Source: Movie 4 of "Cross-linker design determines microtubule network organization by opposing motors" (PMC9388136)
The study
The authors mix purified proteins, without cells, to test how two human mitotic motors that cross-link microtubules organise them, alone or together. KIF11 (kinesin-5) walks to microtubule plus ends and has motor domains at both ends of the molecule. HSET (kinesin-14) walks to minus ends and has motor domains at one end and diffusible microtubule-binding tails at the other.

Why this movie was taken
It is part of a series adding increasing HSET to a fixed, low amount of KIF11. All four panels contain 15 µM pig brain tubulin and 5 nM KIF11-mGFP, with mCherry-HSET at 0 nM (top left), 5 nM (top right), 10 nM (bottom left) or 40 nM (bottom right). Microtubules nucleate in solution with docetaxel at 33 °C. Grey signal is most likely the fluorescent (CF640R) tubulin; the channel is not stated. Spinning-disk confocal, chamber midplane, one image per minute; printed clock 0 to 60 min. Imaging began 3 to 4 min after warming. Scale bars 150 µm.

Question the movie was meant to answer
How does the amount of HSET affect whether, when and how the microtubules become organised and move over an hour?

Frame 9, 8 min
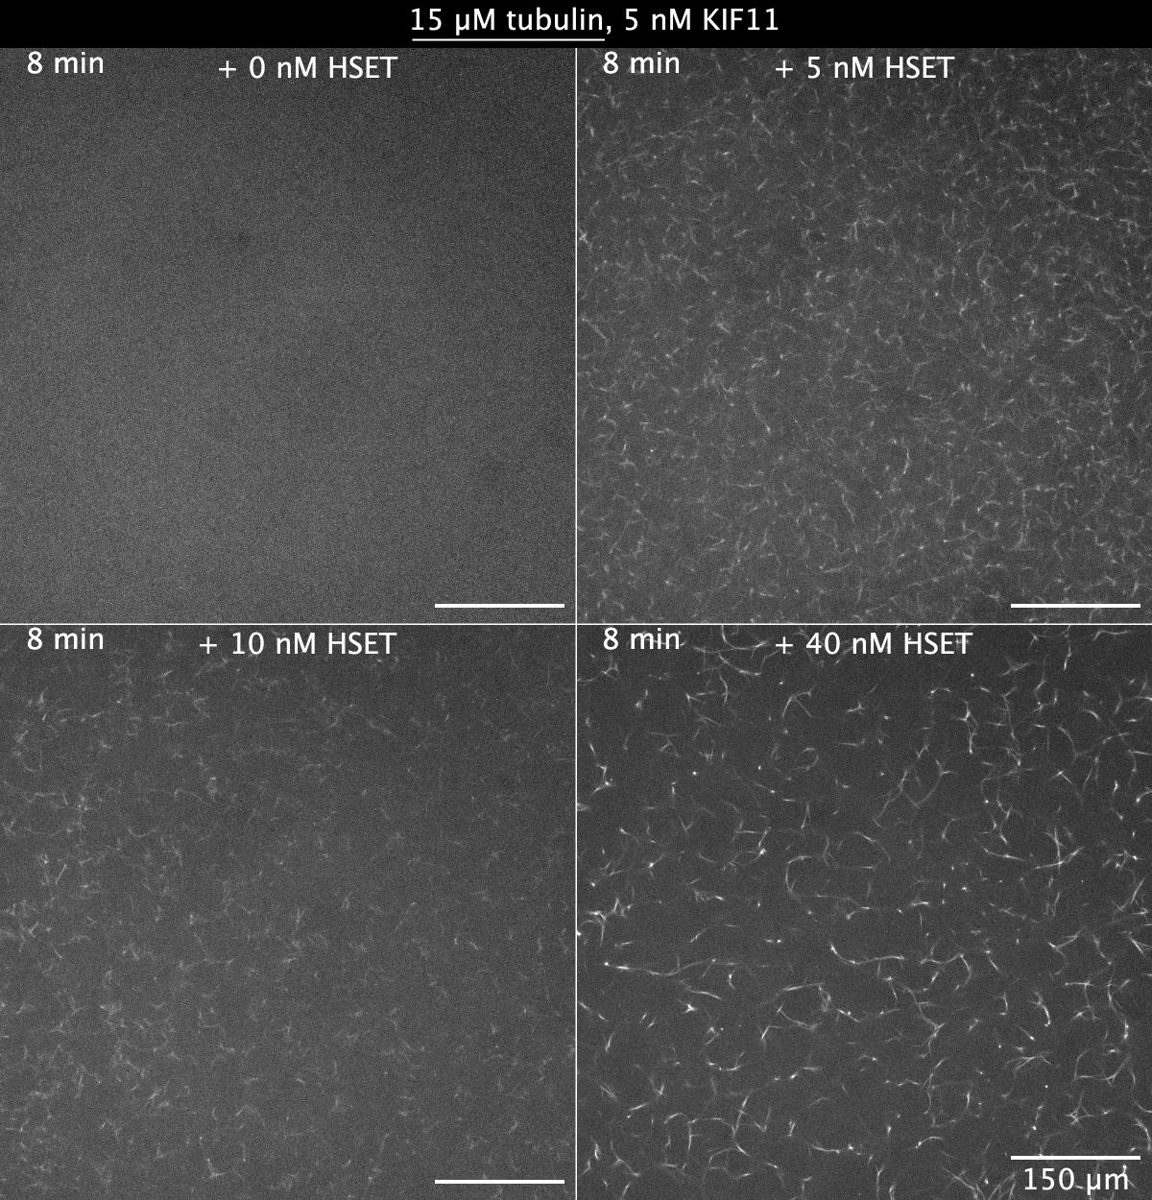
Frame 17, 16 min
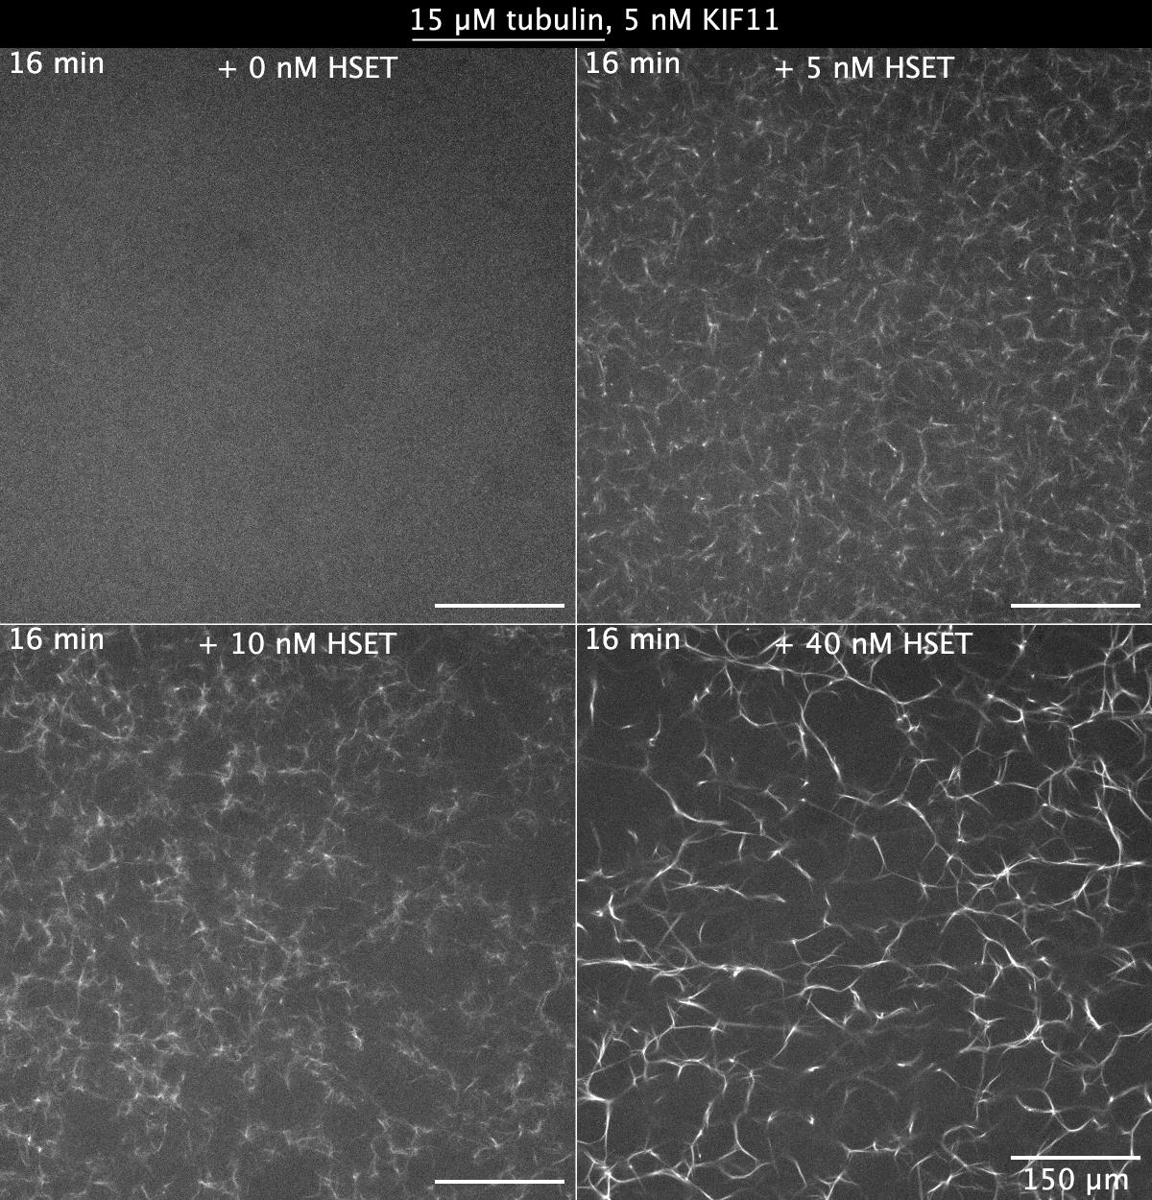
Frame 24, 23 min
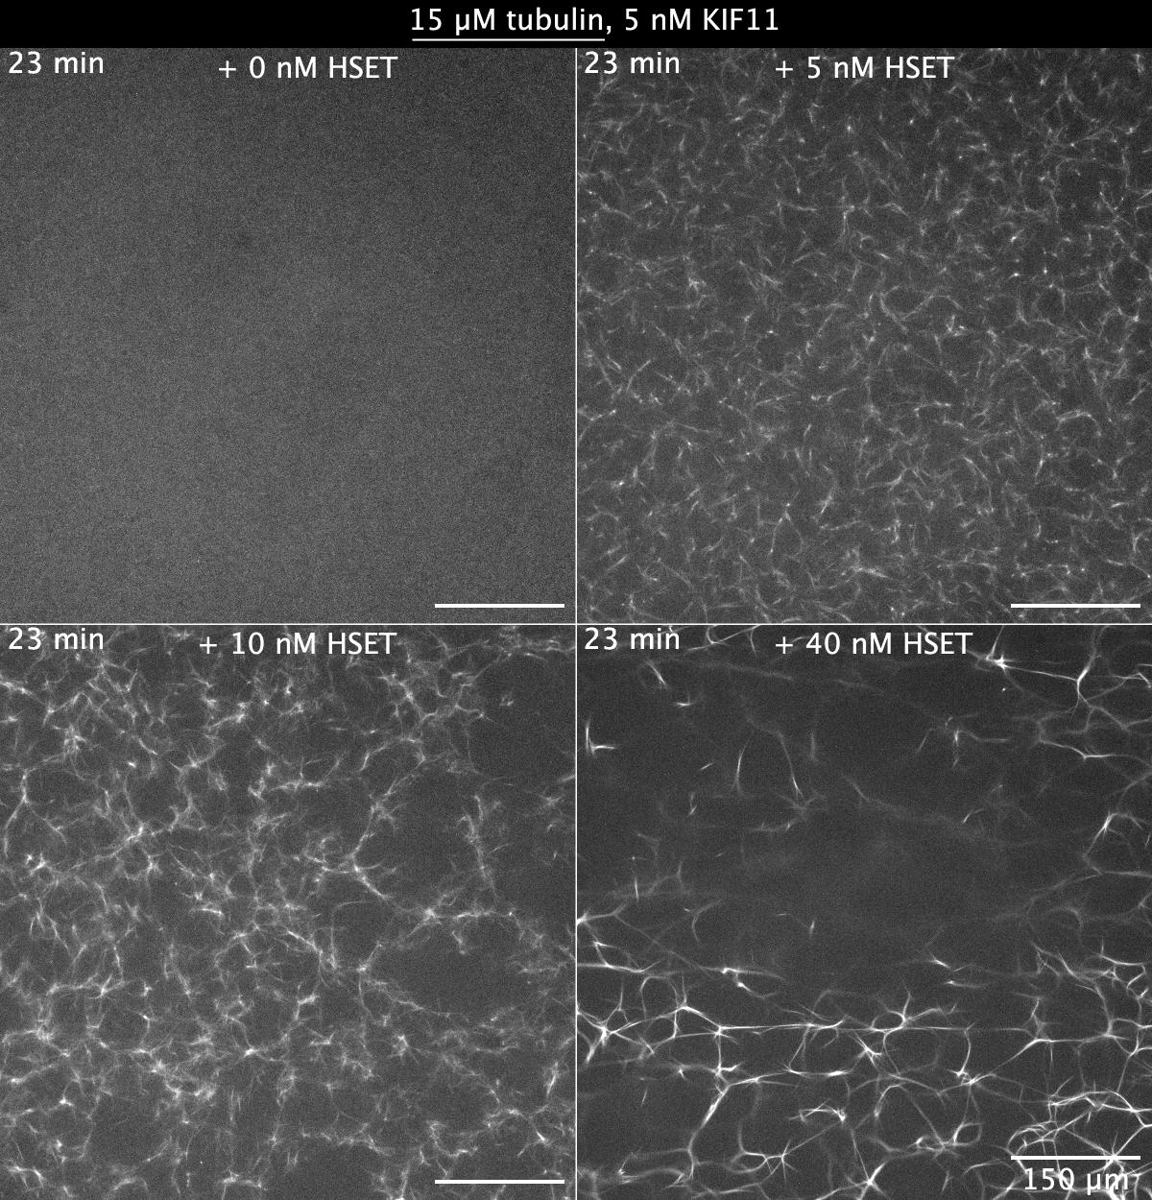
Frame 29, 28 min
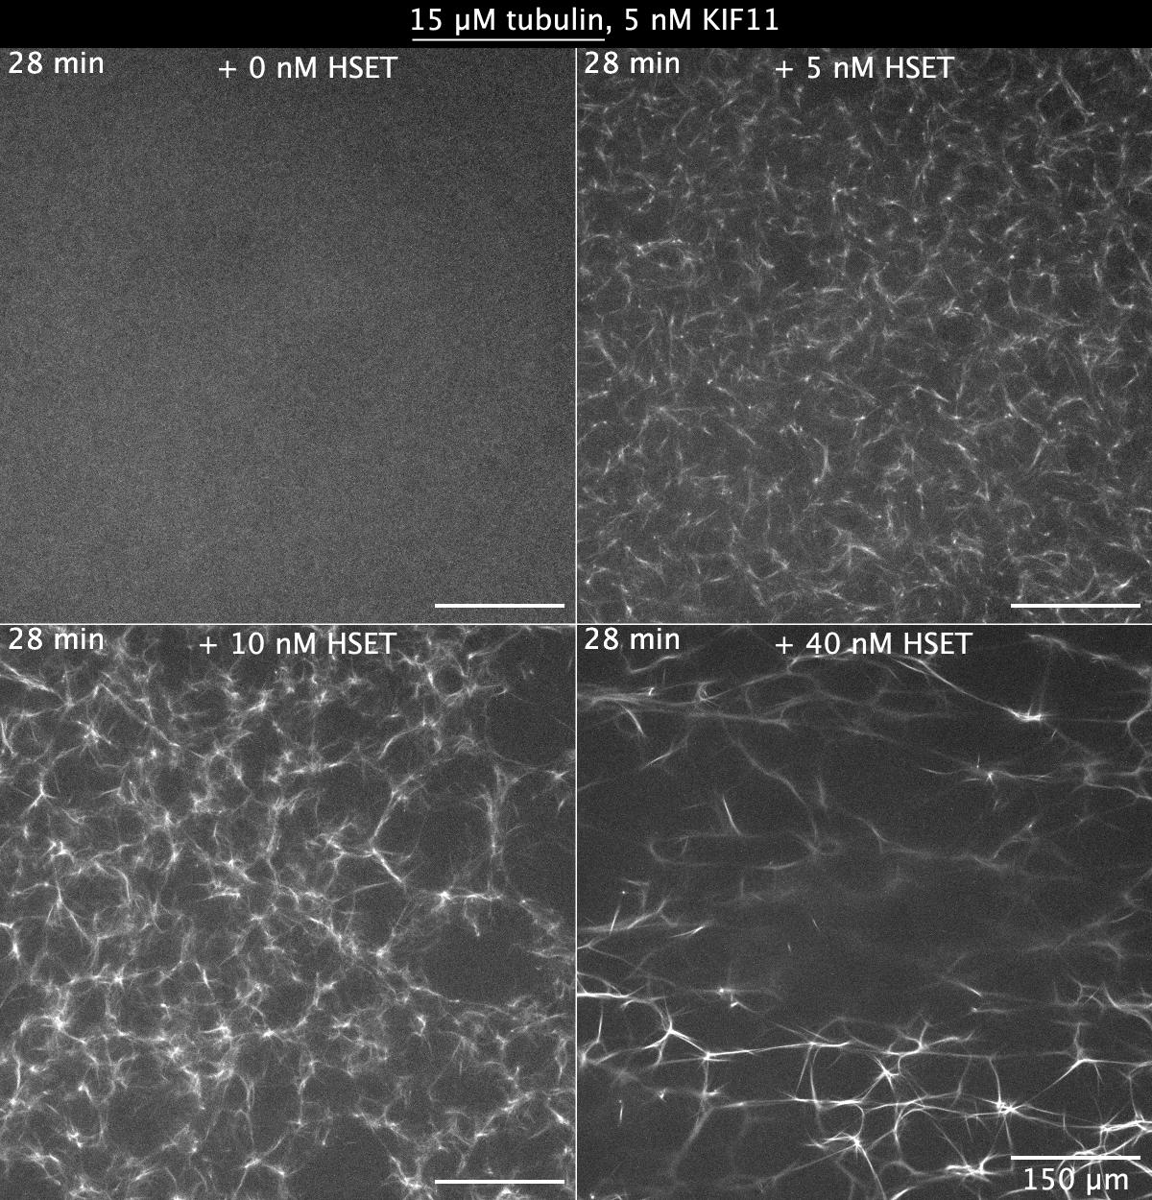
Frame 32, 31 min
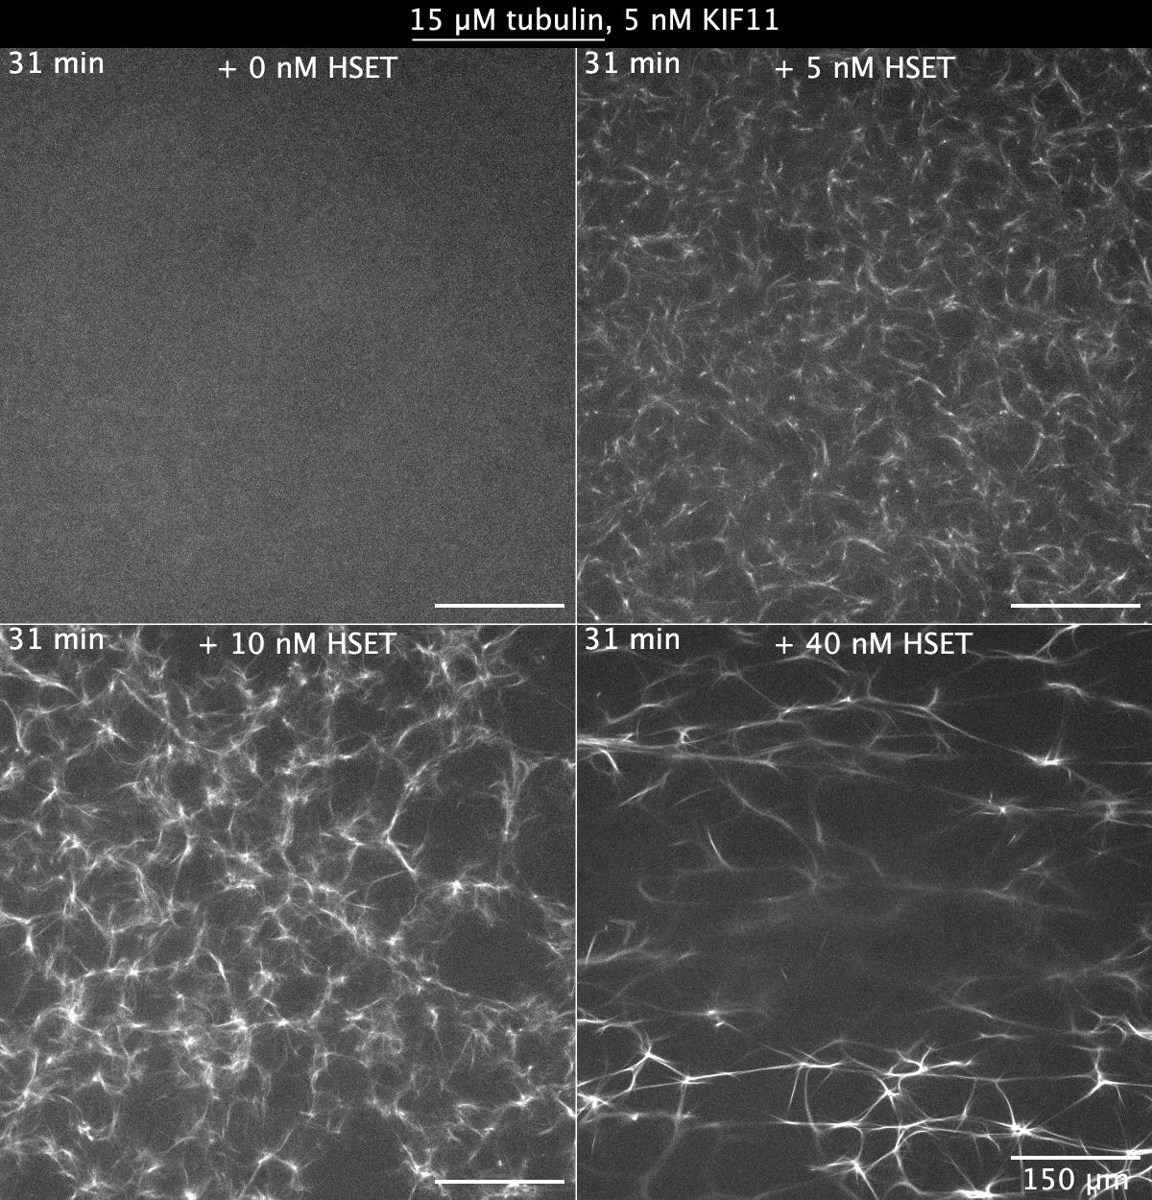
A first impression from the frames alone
Visible network connection and large-scale stretching come apart in both directions. Frames: at 40 nM, bundles hundreds of micrometres apart already separate along one axis from about 9-10 min, while many still look unlinked; a near-continuous network is seen only by about 15 min. At 10 nM, bundles form a connected branched network by about 23 min, yet it keeps its spacings and only drifts. Established: in active gels, large-scale strain is usually expected once cross-linked filaments span the system. Inference: visible connectivity is neither needed nor enough here. Either fine links below resolution already carry stress at 40 nM, motor balance sets whether links generate strain, or a stretching flow carries unlinked bundles. This early window is the best place in the movie to tell motor stress from flow.

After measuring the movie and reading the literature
Gel stretches while its visible pieces look separate
In one sample with high kinesin-14, microtubule bundles that still look separate in a single optical slice already move apart along one axis, while one low-kinesin-14 sample that looks better joined hardly stretches; whether the bundles were really unlinked was not tested.

The decisive tests, tracer beads, z-stacks and a motor-dead control, cannot be done on this file, and each condition is a single sample. What follows concerns one 40 nM and one 10 nM HSET gel.

The stretch is real. At 40 nM, bundles separate along the horizontal axis from about clock 7-8 min (0.4 %/min), reaching 1.4 at 9-10 and about 2.6 by 14-15; the method recovers imposed strain. Small pieces that look isolated separate as fast as the rest in 6 of 6 intervals between 7 and 12 min. At 10 nM, horizontal strain stays within about 0.3 %/min from 17 min, with about 6% vertical shortening.

The connection half is weaker. A delay between strain and visible connection at 40 nM appears under 11 of 15 segmentation rules and disappears under 4 that bridge wide gaps; the 10 nM field fails to pass half-connected under 6 of 15. Moreover, 40 nM usually connects no later than 10 nM (8 of 9 rules where both pass). So the two do not simply come apart: in the contractile gel, strain and linkage climb together.

Ordinary contraction of a 3D gel is the best account, at about 55%. HSET alone at this tubulin and dose gathers material into large bodies (Fig. 1D), the authors class this mixture as contractile (Fig. 4C), and Fig. 3B shows a contractile web at the same tubulin with other motor doses. Across seven measured panels in three other movies, two show x stretch: one strong (100 nM HSET), one late and uneven (HSET alone). Both contain HSET and contract; their shared image axis suggests chamber geometry, but that is inference.

Some evidence does not help. Equal motion of isolated and linked pieces suits hidden links and fluid flow alike. A rod model lets a fragmented slice hide a 3D-joined gel only with long rods and generous capture, and fails with shorter ones. Averaging aligned frames found no hidden web, though weakly. Simple external flow is disfavoured because in-plane strains do not cancel, yet flow from remote contraction remains open.

The 10 nM gel fits weak or balanced motor stress, as the paper's phase plot implies.

The paper does not report strain, connection or their timing. The nearest opened work shows, in actomyosin, that contraction needs connection and that anisotropic attachment sets its axis; delayed contraction and tearing are known for microtubule gels. What is new is a timing contrast in two samples: modest, and unexplained without tracers.

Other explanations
1. Fluid flow driven by gel contracting elsewhere, carrying locally unlinked bundles, about 20%. For: isolated pieces strain like linked ones (6 of 6); early residual 2-3 px. Against: nothing decisive; no beads.
2. Passive external flow (leak, thermal, evaporation), about 12%. For: bulk drift 5-8 px/min at 40 nM before strain; same isolated-piece result. Against: no such strain in the other trackable panels of this movie; x plus y strain is about +2.5 %/min at 12-20 min, whereas pressure-driven flow in a thin slot should have near-zero in-plane divergence (established fluid mechanics, applied by inference; recirculation or out-of-plane gel motion not measured).
3. No real lead: the plane was already connected and the segmentation rule makes the delay, about 8%. For: 4 of 15 rules put connection at clock 4-8. Against: those bridge 14-20 px, where fragments touch by proximity, and the 10 nM field also passes early under them.
4. Thin in-plane microtubule links below detection as the main cause, about 5%. No web in a check, but noise fell only from 3.4 to 2.7.
10 nM half: balanced or weak motor stress favoured; adhesion to the chamber not excluded.

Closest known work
Nearest, PMC5067607 (opened, passages): actomyosin gels; connectivity is a prerequisite for contraction, and anisotropic attachment gives alignment along the channel. Left as new here: only the timing and the matched low-HSET contrast in a kinesin-5/kinesin-14 gel, in one sample each.
PMC4764591 (opened, passages): microtubule gels in egg extract contract in bulk after a lag, can tear, local velocities by PIV. Differs: dynein, whole channel seen, no connection-versus-strain timing.
PMC6198040 (opened, passages): same motors; extensile, locally contracting or globally contracting networks by composition. No such timing in the passages read.
PMC9388136 (source, opened).
PMC9119625 (not opened, abstract opening only): theory separating connectivity from rigidity percolation, relevant to connected gels that do not strain. PMC9835929 (not opened): kinesin-4 contraction/extensile phase map.

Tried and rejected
First PIV script returned nothing, rewritten. Display or tracking artefact as cause of strain: rejected by synthetic recovery and by panels without strain under the same method. Saturation low at the relevant times. Firm 'lead of 3-4 min' in my first draft: withdrawn as a general number because 4 of 15 segmentation rules remove it. Claim that Movies 1 and 2 show no stretch, first made by eye: measured and corrected for Movie 1 HSET. Isolated versus linked motion as a test of flow against network stress: no difference, so it does not discriminate. Short-rod model did not support hidden 3D links. 0 nM panel not trackable before about 25 min and later probably follows fixed background; not used as a no-flow control.

